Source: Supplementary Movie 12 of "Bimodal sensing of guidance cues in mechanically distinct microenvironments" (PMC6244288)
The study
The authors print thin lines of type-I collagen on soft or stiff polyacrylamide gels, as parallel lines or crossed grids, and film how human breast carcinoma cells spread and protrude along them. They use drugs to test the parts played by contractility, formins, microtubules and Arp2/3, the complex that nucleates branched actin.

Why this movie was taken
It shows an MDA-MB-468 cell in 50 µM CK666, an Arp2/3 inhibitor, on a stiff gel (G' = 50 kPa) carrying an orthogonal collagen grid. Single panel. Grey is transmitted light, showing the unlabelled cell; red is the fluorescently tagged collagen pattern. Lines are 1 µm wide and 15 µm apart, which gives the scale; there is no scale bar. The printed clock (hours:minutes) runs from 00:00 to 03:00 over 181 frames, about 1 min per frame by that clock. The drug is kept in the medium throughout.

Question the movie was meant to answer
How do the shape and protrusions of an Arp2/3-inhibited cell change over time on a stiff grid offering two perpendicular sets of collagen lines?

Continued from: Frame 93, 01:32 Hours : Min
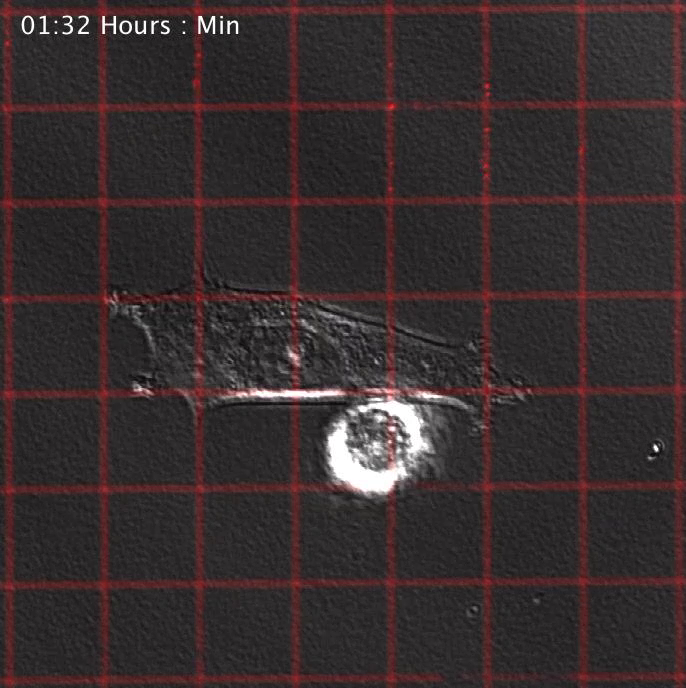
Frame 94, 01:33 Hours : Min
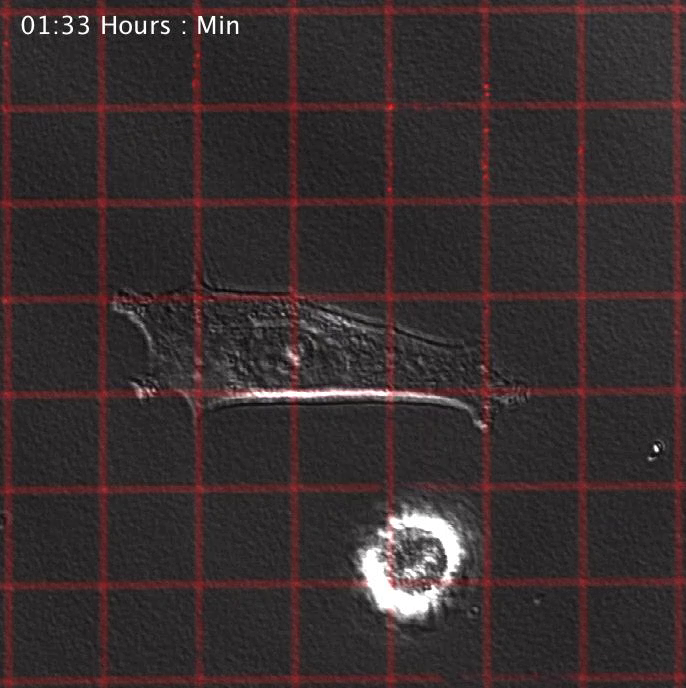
The cell holds its span and both line directions for this minute, and its edges stay taut between the same collagen anchors. The round neighbour moves about 19 µm away and leaves the edge entirely, yet the long ridge does not recoil or shift. This strengthens the view that the cell's own contractility and its collagen contacts set its shape. Any tether between the cells has probably released or was too weak to carry load.

With the neighbour's halo gone, the ridge curves smoothly into the lower branch at the leading end, whose tip is now compact on the perpendicular line. I was therefore too quick at 01:32 to infer less pull there: this branch probably still bears tension. The upper branch loses its frayed tip, and the forward fan narrows around its line without advancing, consistent with weaker probing off collagen. These changes are small and may be ordinary protrusion turnover.

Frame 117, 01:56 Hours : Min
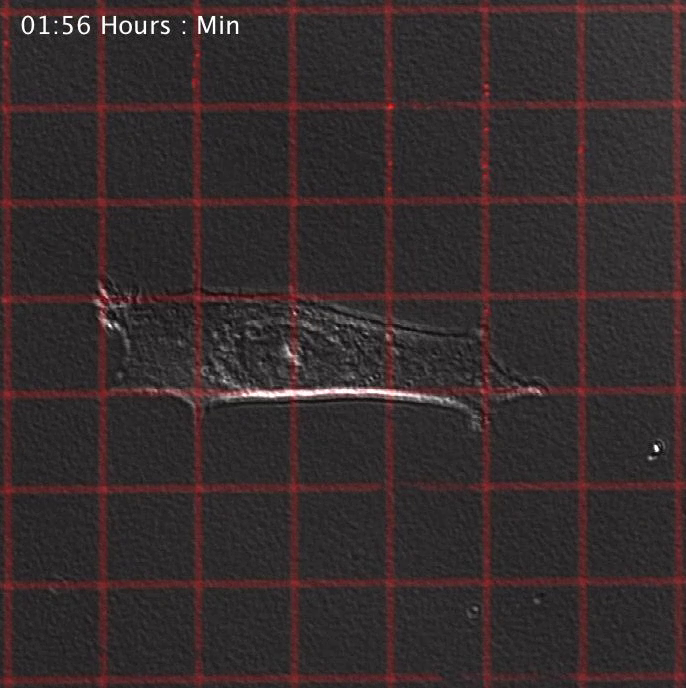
The cell lengthens at both ends, from about 65 to 70 µm, and gains perpendicular footholds at the new reach, so elongation still does not commit it to one direction. At the far end, the frayed protrusion reaches the next crossing by about 01:52, then spreads roughly 3 µm one way and 5 µm the other along the crossing line. The sideways spike below it also lengthens, and the edge between them moves outward 3-4 µm in two steps: about 2 µm by 01:43, then the rest after 01:47, as the outer crossing is gripped. Unlike the 01:27 bulge, this advance probably lasts because its flanking anchors moved too.

The upper corner's perpendicular protrusion regrows into a knob about 6 µm long by 01:44, thins by 01:52 and is gone by 01:56, leaving a smooth edge. Tension may have shifted to the newer anchors. The leading tip gains 2-3 µm by 01:48 and ends as a slender point, while its upper branch regrows to nearly 10 µm.

The long ridge barely shifts, so its contacts still hold. The round cell has left by 01:37, ruling out a lasting tether.

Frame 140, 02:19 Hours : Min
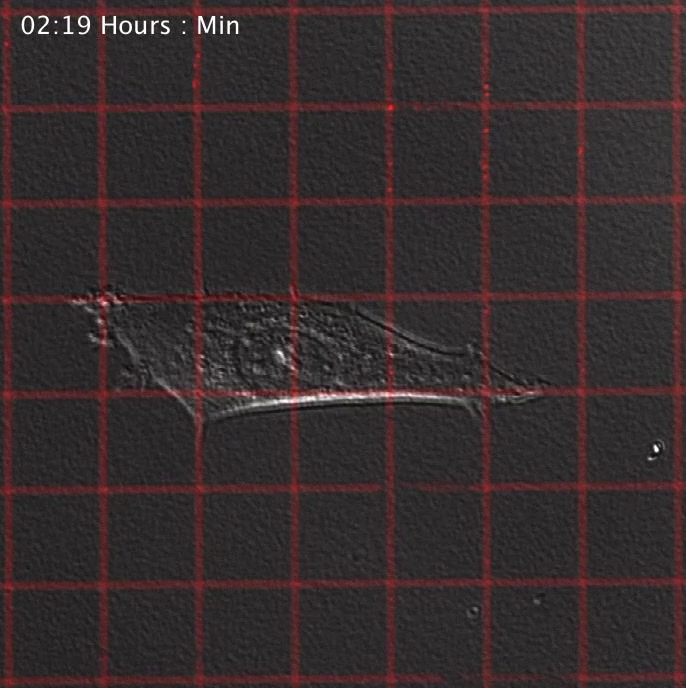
The cell keeps elongating, from about 70 to 75 µm, but gains length only at the far end. There, protrusions pass the crossing and reach about 5 µm along the upper line, mostly between 02:04 and 02:11. The leading tip makes no net advance.

My 01:56 expectation that the advanced flat-side edge would last was wrong: its sideways foothold is lost by about 02:01. As it goes, a knob sprouts on the perpendicular line at the middle crossing and lengthens to about 9 µm by 02:07, and the edge retracts into an oblique span anchored there. Spiky clumps bud from this span over bare gel, and one briefly reaches the line at 02:11-02:13, but none yet restores the foothold. The knob disappears by about 02:17, leaving a tapered strand. The ridge has meanwhile slanted toward this contact, as expected if it carries myosin tension.

At the leading end, the upper branch vanishes by 02:04 and regrows by 02:15, while the lower branch shortens after 02:11. The upper corner's perpendicular spike is also transient. With Arp2/3 inhibited, perpendicular footholds keep turning over while the span along the other lines grows, probably through formin-driven protrusion at collagen contacts.

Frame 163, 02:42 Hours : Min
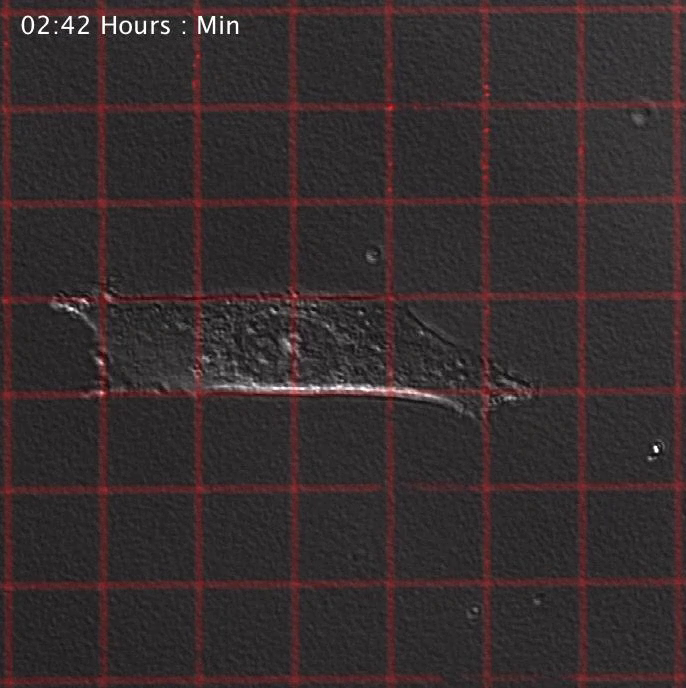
The cell shifts from lengthening to filling the grid squares it already spans. Its length stays near 75 µm: the far end gains about 3 µm along the upper line, while the leading tip slips back 1-2 µm. The sideways foothold returns quickly, reaching the next crossing by about 02:21. A thin, smooth sheet replaces the oblique span over bare gel, so corner anchors can support a broad sheet despite Arp2/3 inhibition. The foothold slips at 02:34 and recovers by 02:38.

As that side is rebuilt, the downward strand at the middle crossing shortens gradually and is gone by 02:38. The ridge settles onto the horizontal line without an abrupt snap, suggesting that adhesions peeled off progressively while myosin tension passed to other contacts.

The upper flank extends along its line behind a small cluster of spikes and reaches the next crossing by about 02:29, so both long edges now largely follow parallel lines. The upper corner's perpendicular spike grows again from about 02:24 and is gone by 02:39. The leading end's upper branch is lost by 02:34, and its lower branch grows, then shortens after 02:38. Elongation therefore was not a steady trend, and the flat side's perpendicular contact still shapes the cell.

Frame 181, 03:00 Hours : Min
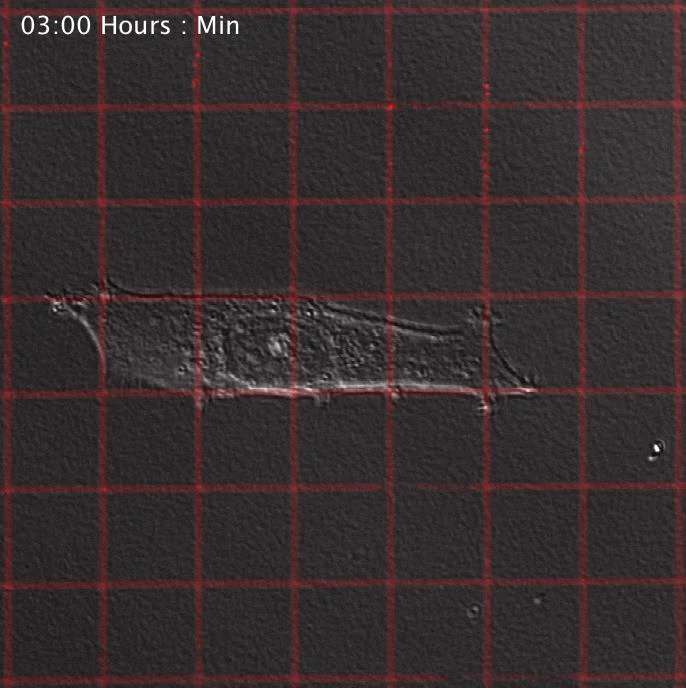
The cell ends the movie still exchanging footholds, while its long span stays near 75 µm and neither end gains clear ground. At the leading end, the upper branch regrows to about 9 µm by 02:48 and reaches 12-13 µm, almost to the next crossing. As it grows, the upper flank peels off its line from the crossing back toward the nucleus, mostly between 02:50 and 02:54, leaving a smooth span to the new branch. This gradual peeling fits myosin tension unzipping adhesions as the load moves to another anchor.

Below, the lower branch is lost by 02:48 and the ridge settles onto its line and loses much of its relief contrast; short spikes later bud there, mostly near crossings, and a 3 µm branch re-forms. On the flat side, the lower corner's foothold fades by 02:57 and that corner rounds off, but the broad sheet still spans most of its grid square, so it persists without a distinct spiky foothold at that corner.

Over three hours under CK666, this cell elongates along one set of lines, from a length-to-width ratio of about 1.4 to more than 4, while its perpendicular protrusions come and go. Its body axis has therefore committed, though its probing has not. Formin-driven protrusion remains plausible but untested here.

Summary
The cell balances protrusion at collagen contacts against contractile tension, probably from myosin II, across bare gel. Under CK666 it starts well spread, about 40 by 30 µm (00:00), fills a bare corner by 00:08 and extends short spikes along both line directions. Its ends then lengthen along one set of lines, reaching about 51 µm by 00:36. It leaves the bottom line by about 00:40, stays pinned at a sharp corner on a perpendicular line until 00:44, then recoils and straightens into a taut ridge. Length reaches about 63 µm at 01:13, 70 µm at 01:56 and 75 µm at 02:19, then stays near that value, while the body narrows to roughly one 15 µm grid square. Spread area grows by about a quarter by 00:36 and then changes little, so later lengthening mostly redistributes the cell. About 60% of the end-to-end gain is at the far end, opposite the leading tip. The nuclear region moves only 2-3 µm along the cell's long axis but about 7 µm across it, away from the side that detached, so this is stretching and sideways shift more than migration. Throughout, perpendicular branches grow, shrink and regrow, mostly at crossings. A sheet fills the flat side by 02:42 and largely remains at 03:00, with one corner rounded.

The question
The movie answers this for one cell. A compact polygon (00:00) gains end protrusions (00:36), becomes an elongated body with a taut ridge (01:13, 01:33) and ends as a band lying mainly between two parallel lines (03:00). Its length-to-width ratio rises from about 1.4 at the start to 1.6 (00:36), 3.3 (01:33), 3.7 (01:56) and more than 4 (02:42, 03:00). Protrusions are mostly short, frayed or spiky and follow collagen in both directions. Perpendicular footholds turn over within minutes to tens of minutes, while the long span persists: the body axis commits to one direction, but probing stays two-directional. The movie alone cannot show that Arp2/3 inhibition causes this, having no pre-drug period. In the paper's untreated movie of the same stiff grid (Supplementary Movie 3), two spread cells stay star-shaped, with ratios near 1.2 from about 01:30 to beyond three hours, which points the same way but is a small sample. In related work on dense collagen nanolines, CK666 also made cells elongate on 50 kPa gels where untreated cells stayed round (PMC6226003). Actin, myosin and adhesions are unlabelled, so formin and tension roles remain inferences.

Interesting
1. Branches repeatedly regrow at the same crossings, especially at the leading end (lower branch lost by 01:09, back by 01:18). Leftover adhesions or matrix changes could mark these sites, or crossings may simply offer more collagen. Regrowth is certain; memory is speculative. Test: image paxillin, and compare regrowth at used and unused crossings.

2. The side that leaves the bottom line by 00:40 becomes a thick, smooth ridge (01:13, 01:33), then a fainter edge bearing spikes at 03:00. A contractile cable may form there and weaken as the edge regains collagen. Moderately sure of the sequence, unsure of the cable, since relief contrast also reflects thickness. Test: image actin and myosin light chain, cut the ridge by laser, or add blebbistatin.

3. A thin sheet spans bare gel by 02:42 despite CK666. It could reflect residual Arp2/3 activity, formin-built actin, or membrane stretched between anchors; Arp3-deficient fibroblasts also advance cytoplasm between filopodia (PMC7882613). The sheet is clear, its cause is not. Test: label Arp2/3 and actin, use Arp2/3 knockout, and add a formin inhibitor.

